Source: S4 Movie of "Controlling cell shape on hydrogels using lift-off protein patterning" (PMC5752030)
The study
The authors put patterns of extracellular matrix protein on soft polyacrylamide gels, using either photoresist lift-off or microcontact printing (a rubber stamp prints protein on glass, and the gel is then polymerized against it). They compare the patterns and film dog kidney epithelial (MDCK) cells on them.

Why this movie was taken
It shows cell pairs (doublets) on microcontact-printed 25 kPa gels. Other movies show single cells and lift-off gels. Each row is a separate recording of one pair on one square frame pattern. Columns, all greyscale: left, fluorescently labelled gelatin, marking the protein pattern; middle, phase contrast, showing cell outlines; right, LifeAct-GFP, which labels actin. The gels carry collagen I mixed with the labelled gelatin. Cells were seeded 16 h before imaging with a 40x air objective. One frame every 5 min; the printed clock runs from 0 to 70 min. Scale bar 45 µm.

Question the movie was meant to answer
How do the two cells on a printed frame, their outlines and their actin behave over time, relative to the pattern and to each other?

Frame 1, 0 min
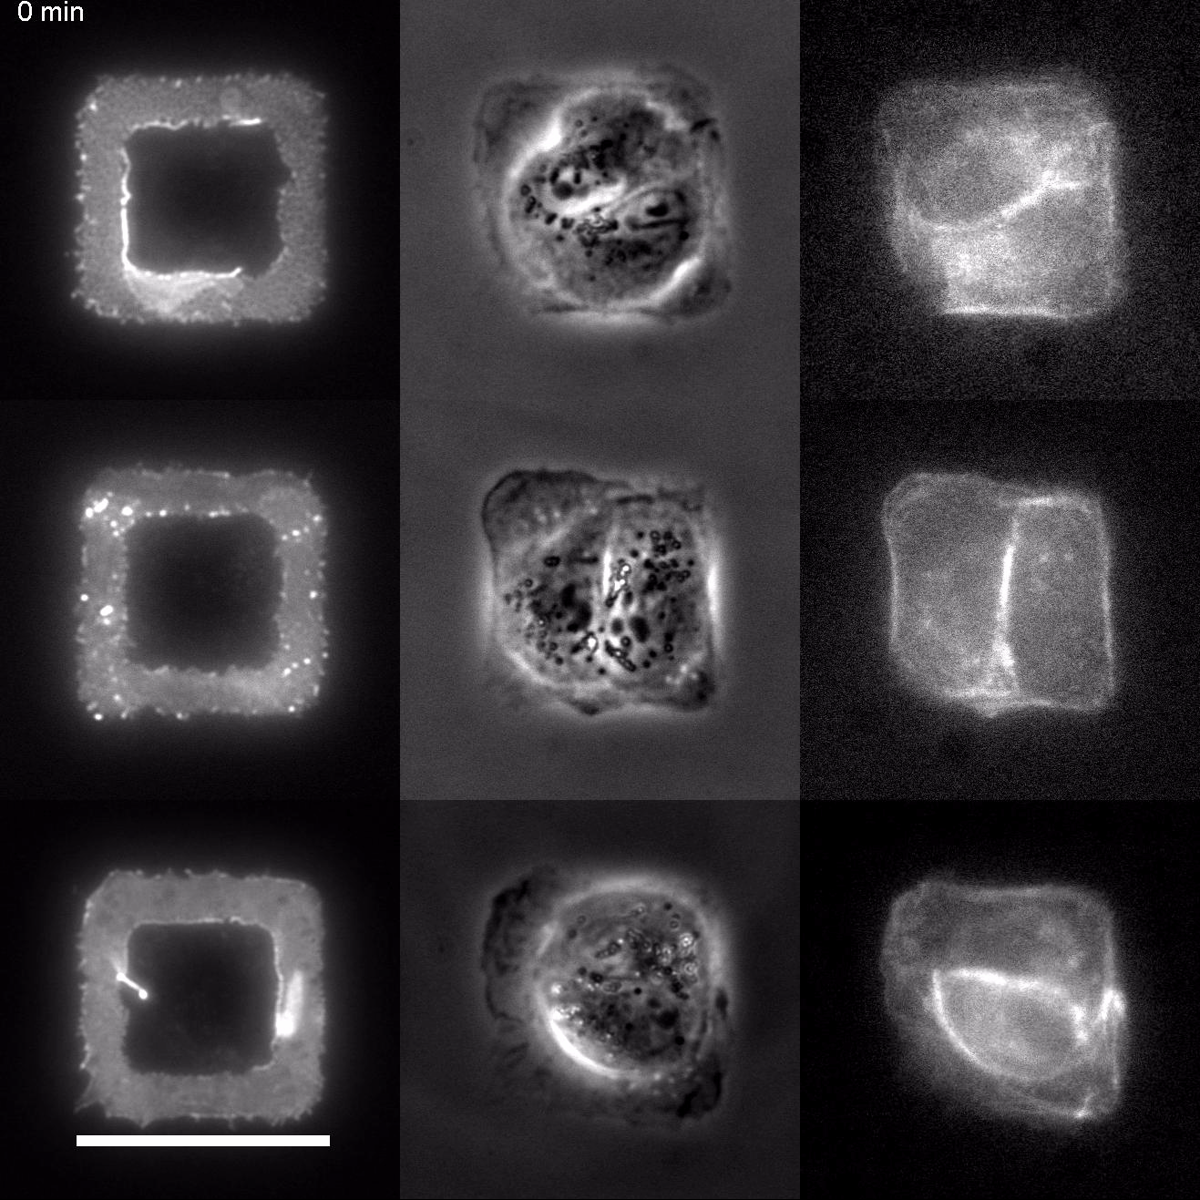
Each recording holds two MDCK cells confined to an adhesive frame about 45 µm wide. Their integrins can grip the collagen and gelatin of the printed border, while the bare polyacrylamide centre should offer little attachment. Epithelial pairs normally balance two kinds of adhesion, with actomyosin pulling on the matrix at focal adhesions and on the neighbour through cadherin junctions. Because the 25 kPa gel resists that pull, the movie can test whether a fixed adhesive outline also holds the junction and the actin in place.

After 16 h, all three pairs have spread over most of their frames, and their bodies bridge the non-adhesive centre. Occupancy is incomplete, though: the upper and lower pairs both leave the lower-left corner almost bare of LifeAct. LifeAct marks actin along outer edges, including straight or slightly inward-bowed borders between corners, as expected for cables under tension anchored at the ends.

The pairs differ in how they share the square. The middle pair is split by a nearly straight, actin-rich contact. The upper pair meets along a sinuous, oblique one. In the lower pair, the cells meet along a bright, gently sloping contact, and a strong actin arc bounds the lower cell's rounded body. The bright phase rim runs around both cell bodies, so both are probably thick and domed. Thin phase-dark lamellae occupy some corners, but one frame cannot show whether they are advancing.

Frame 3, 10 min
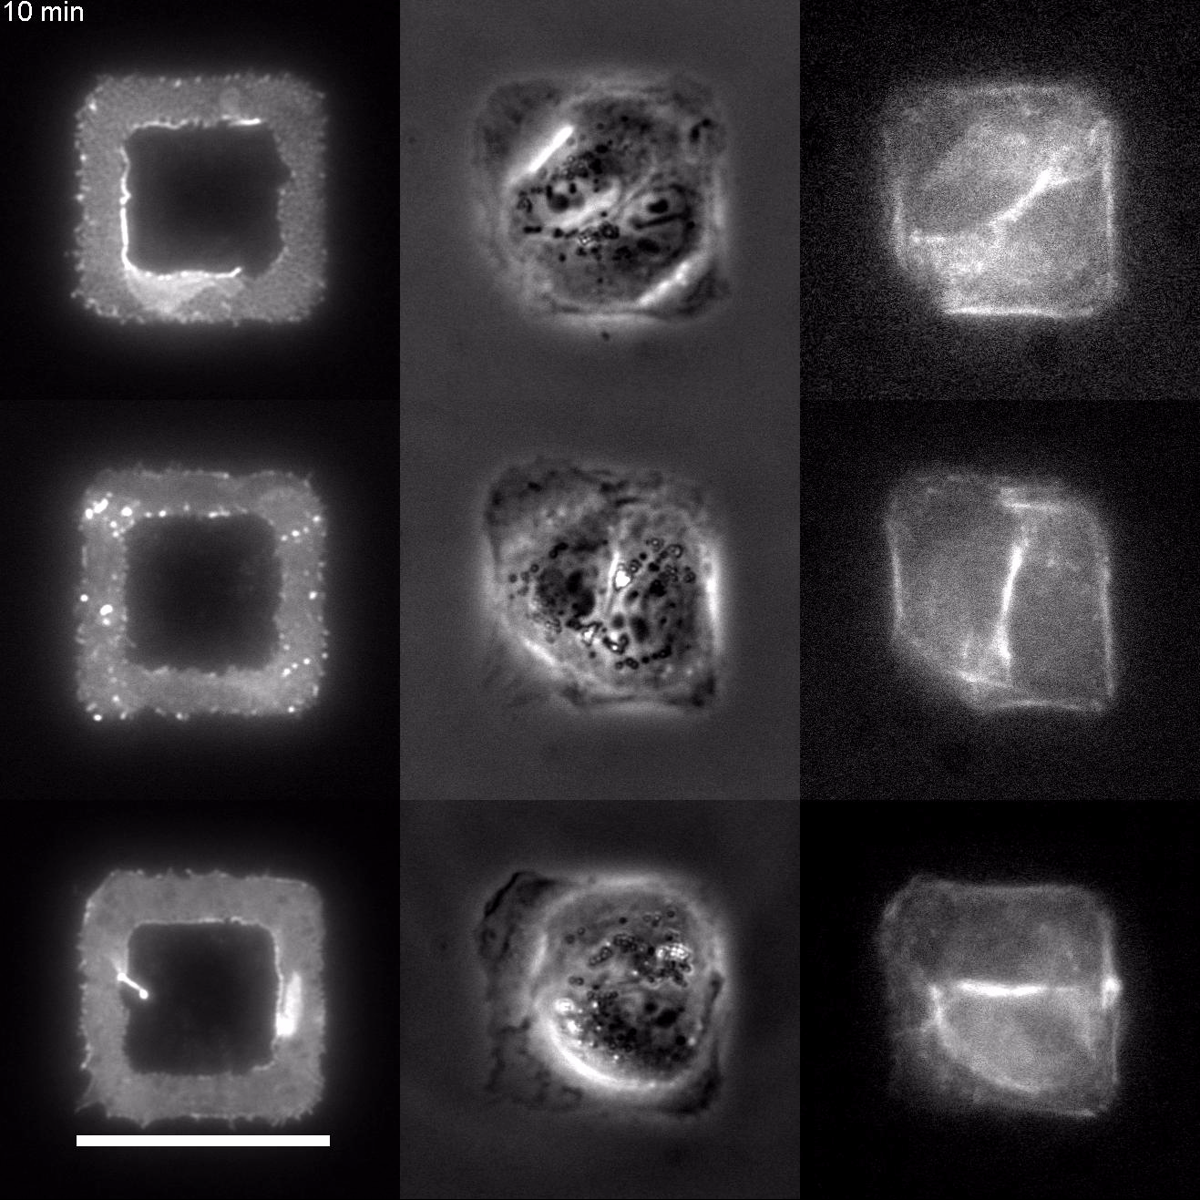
The pairs are remodelling their contacts and beginning to turn within their frames, while the gelatin beneath them stays fixed. Cell interiors rotate about 5° counterclockwise in the upper and lower pairs and about 7° clockwise in the middle pair. In the upper pair the oblique half of the contact steepens by roughly 15° and its other limb slides down the side, but the contact stays kinked. In the lower pair the sloping contact levels out and its LifeAct signal concentrates along the middle. Opposed crawling of the two cells could turn contact and interiors together; rising junctional tension, probably from myosin II, could help level the contact but would not by itself turn the cell bodies.

The middle pair keeps its junction, but its left cell draws its actin edge in from a lower corner, leaving an oblique border across it. Local adhesions there have probably weakened, so the printed protein permits attachment without guaranteeing occupancy. At the junction's other end, the actin bundle along the right cell's top edge overhangs the left cell more as the junction tilts away beneath it, perhaps an overlapping edge.

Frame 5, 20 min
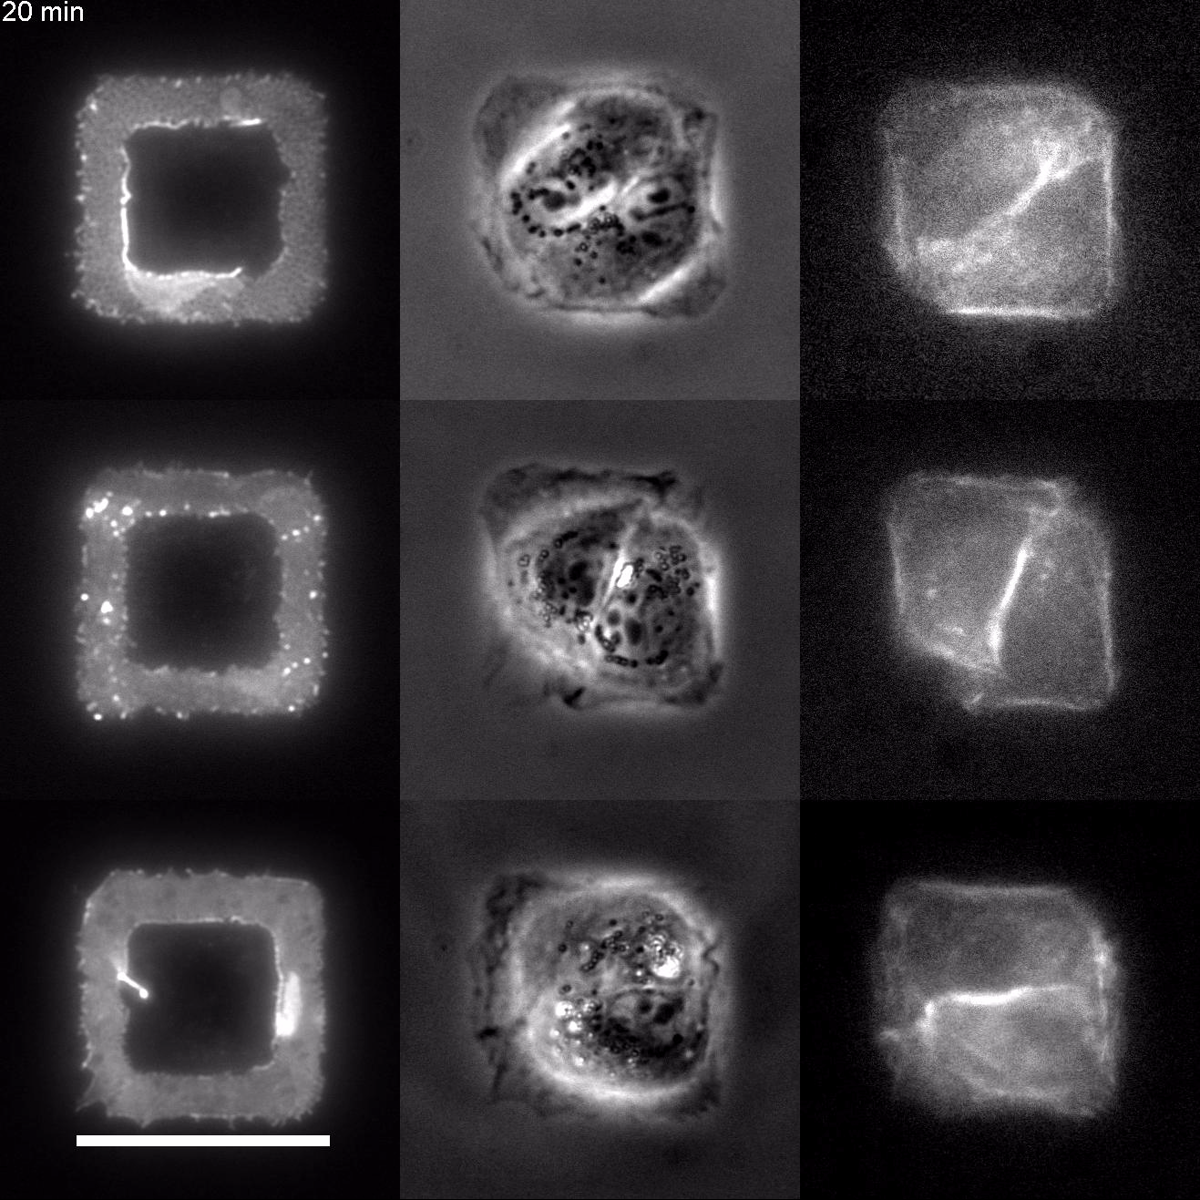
The middle pair is shifting its two cells in opposite directions around the frame while keeping its cadherin-type contact. The straight actin junction tilts about 9° further from upright, and the cell interiors turn clockwise by a similar amount. The actin bundle that reached over the left cell is gone, and that cell's upper edge, with a phase-dark ruffle, now runs toward the right cell's corner. At the junction's other end a notch opens, where the right cell holds a small lamella on the bottom border. Opposed crawling explains the matched turning of junction and interiors better than uneven junction tension alone. Rotation of this kind is common in other epithelial pairs on square patterns (PMC4824460).

In the lower pair, the arc bounding the lower cell fades and its actin spreads outward, while the domed phase rim weakens and widens. That cell is probably flattening as cortical tension relaxes, and its thin sheet begins to enter the bare lower-left corner. The contact keeps its strong actin but bends down at its left end.

The upper pair's contact also turns a few degrees counterclockwise with the cell interiors; its lower-left end keeps sliding toward the bare corner, while actin stays splayed at its upper end. None of the pairs separates.

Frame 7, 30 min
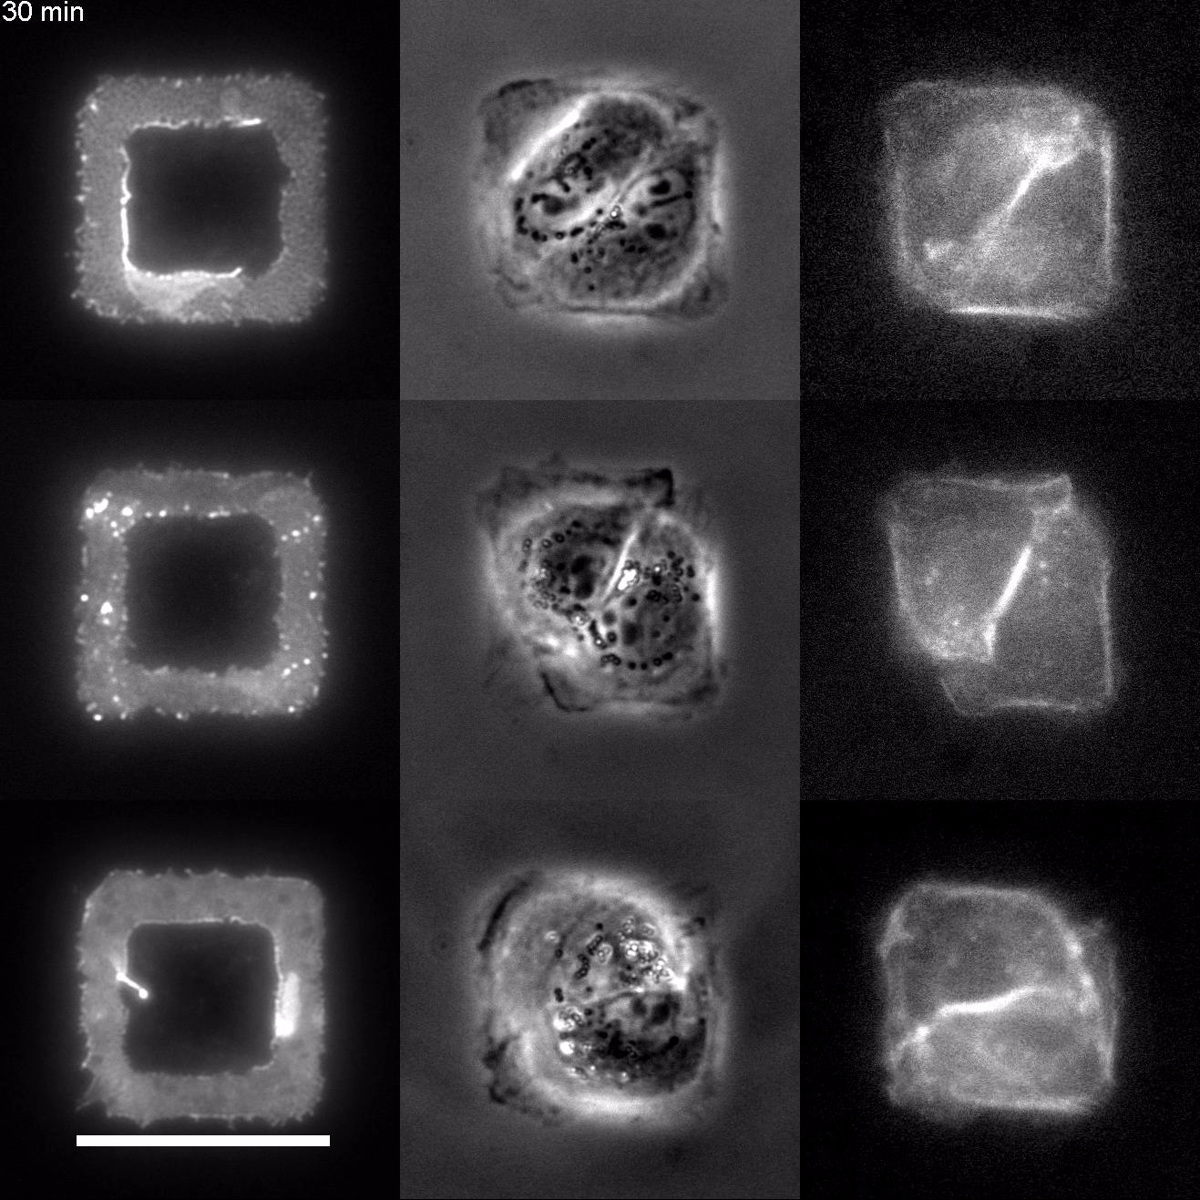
The middle and lower pairs are becoming pinwheel-shaped, each cell advancing along the adhesive border past one end of the shared junction. In the middle pair, the left cell pushes a ruffled, actin-edged corner further along the top, while the right cell's bottom lamella broadens toward the vacated corner. These opposed protrusions support the crawling explanation, probably driven by Rac and Arp2/3. The junction and the cell interiors both turn about 6° clockwise, so the pair is rotating slowly and not only extending its edges.

In the lower pair, the contact's kinked left end extends to the border, giving the upper cell more of that side. On the opposite side the upper cell's actin edge cuts obliquely across the corner, leaving a faint actin-containing fringe outside it, perhaps the lower cell's lamella or retraction remnants. This shift has the opposite handedness to the middle pair, so the symmetric frame does not impose one direction.

The upper pair also turns, about 5° counterclockwise, and a thin, LifeAct-dim sheet enters its bare lower-left corner. Its bright phase cleft narrows to a line along the actin contact, suggesting closer apposition or flatter cell tops.

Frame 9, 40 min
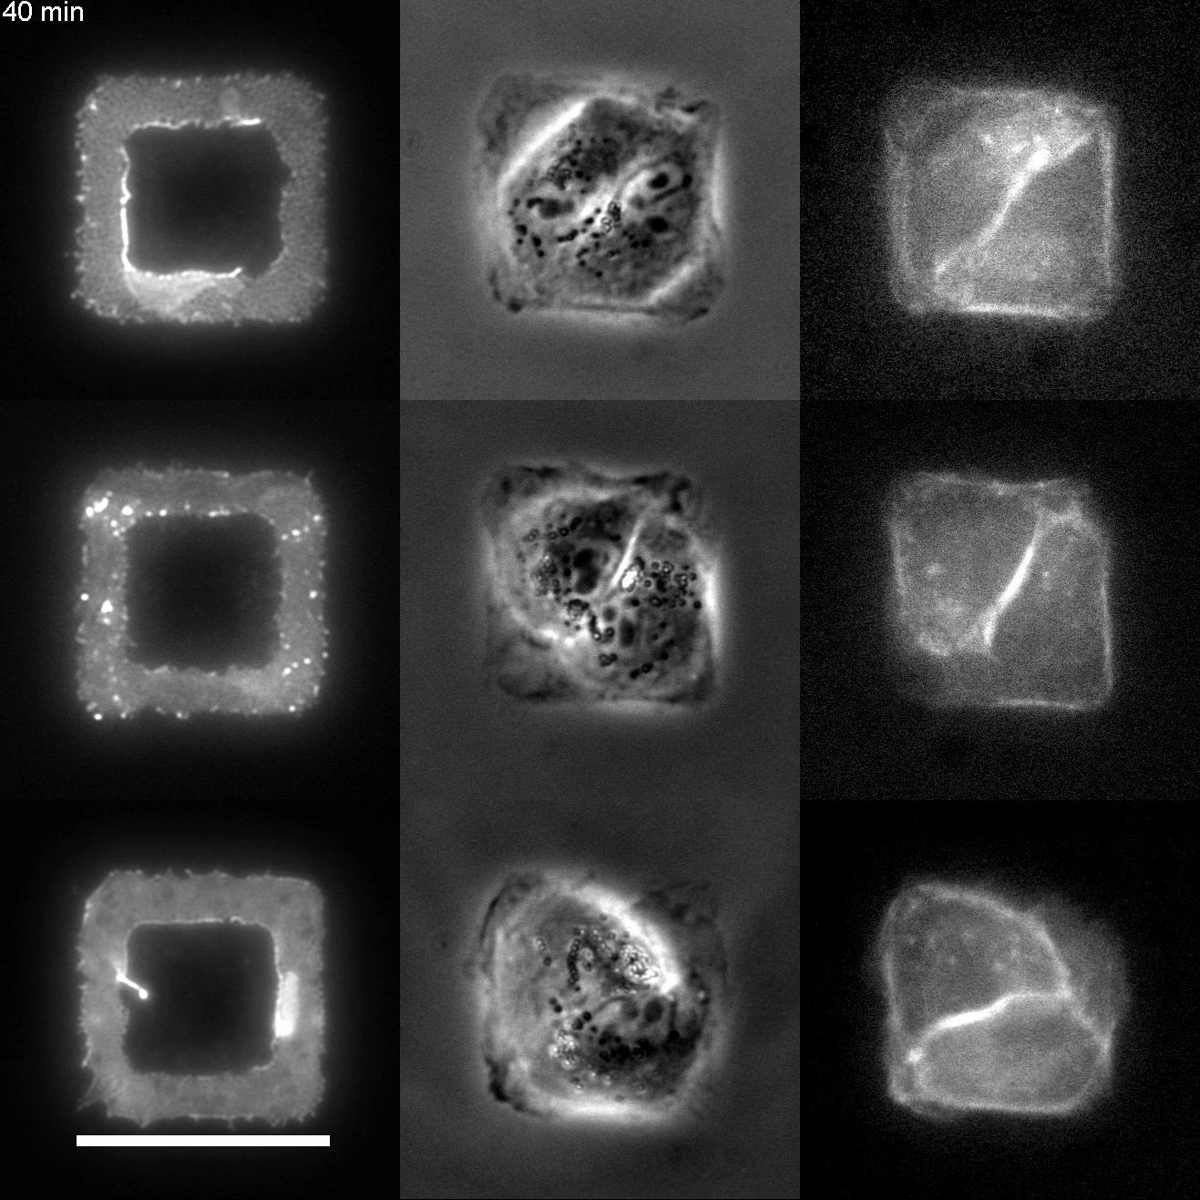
All three pairs are moving cells into vacant or contested corners, so the whole frame stays attractive even as each occupant changes. In the middle pair, the right cell's bottom lamella spreads across the vacated corner between 35 and 40 min. Its LifeAct signal is faint, as expected for a thin sheet without a thick actin cable. The left cell's protruding upper corner flattens, and the junction continues its slow clockwise turn, by about 4°.

In the lower pair, the upper cell pulls its actin edge further from one corner while the fringe outside grows into a broad, thin fan. This growth favours an advancing lamella, probably the lower cell's, over retraction remnants. The junction stays attached, now meeting the outer edges at a clear vertex, so cadherin adhesion probably keeps the partners coupled as they shift.

The upper pair's contact steepens and its lower end reaches the once-bare corner, where a dark-tipped ruffle now sits at the edge of the printed protein. Cell interiors turn about 6° counterclockwise with it, so this contact is being carried round by the cells as well as gathering a more continuous line of actin.

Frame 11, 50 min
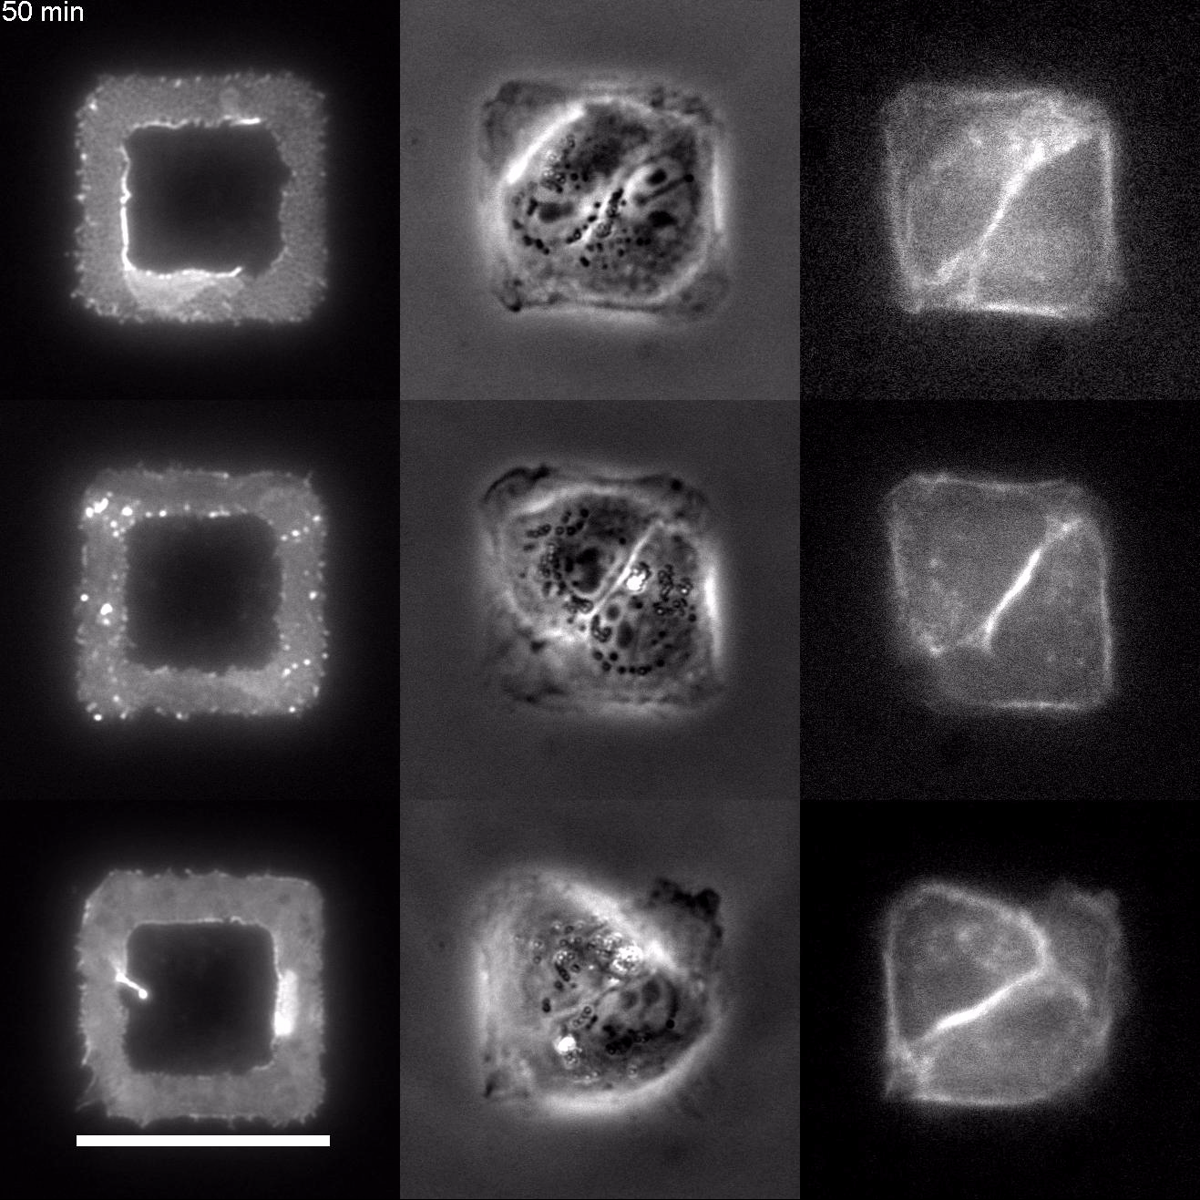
All three pairs continue to turn as units while exchanging corners, which makes coordinated partial rotation more convincing. In the lower pair, whose junction turns fastest at about 9° in 10 min, the lower cell drives its lamella up the side into the corner its partner left. Dark ruffles gather at the lamella's front, as expected where Arp2/3-built actin outpaces adhesion. The actin arc between this lamella and the cell body weakens, supporting the view that the lamella belongs to the lower cell. That cell's opposite edge rounds away from its lower-right, trailing corner, while the junction straightens and tilts counterclockwise.

The middle pair's junction swings a further 5° clockwise, at its earlier pace, mostly because its upper end slides toward the right cell's outer side while its lower end stays nearly fixed. Junction remodelling at one end could therefore contribute as much as crawling.

The upper pair turns a few degrees counterclockwise, and its contact's lower end forks more clearly into two actin strands, probably overlapping edges of the two cells. Cell contact persists in all three pairs.

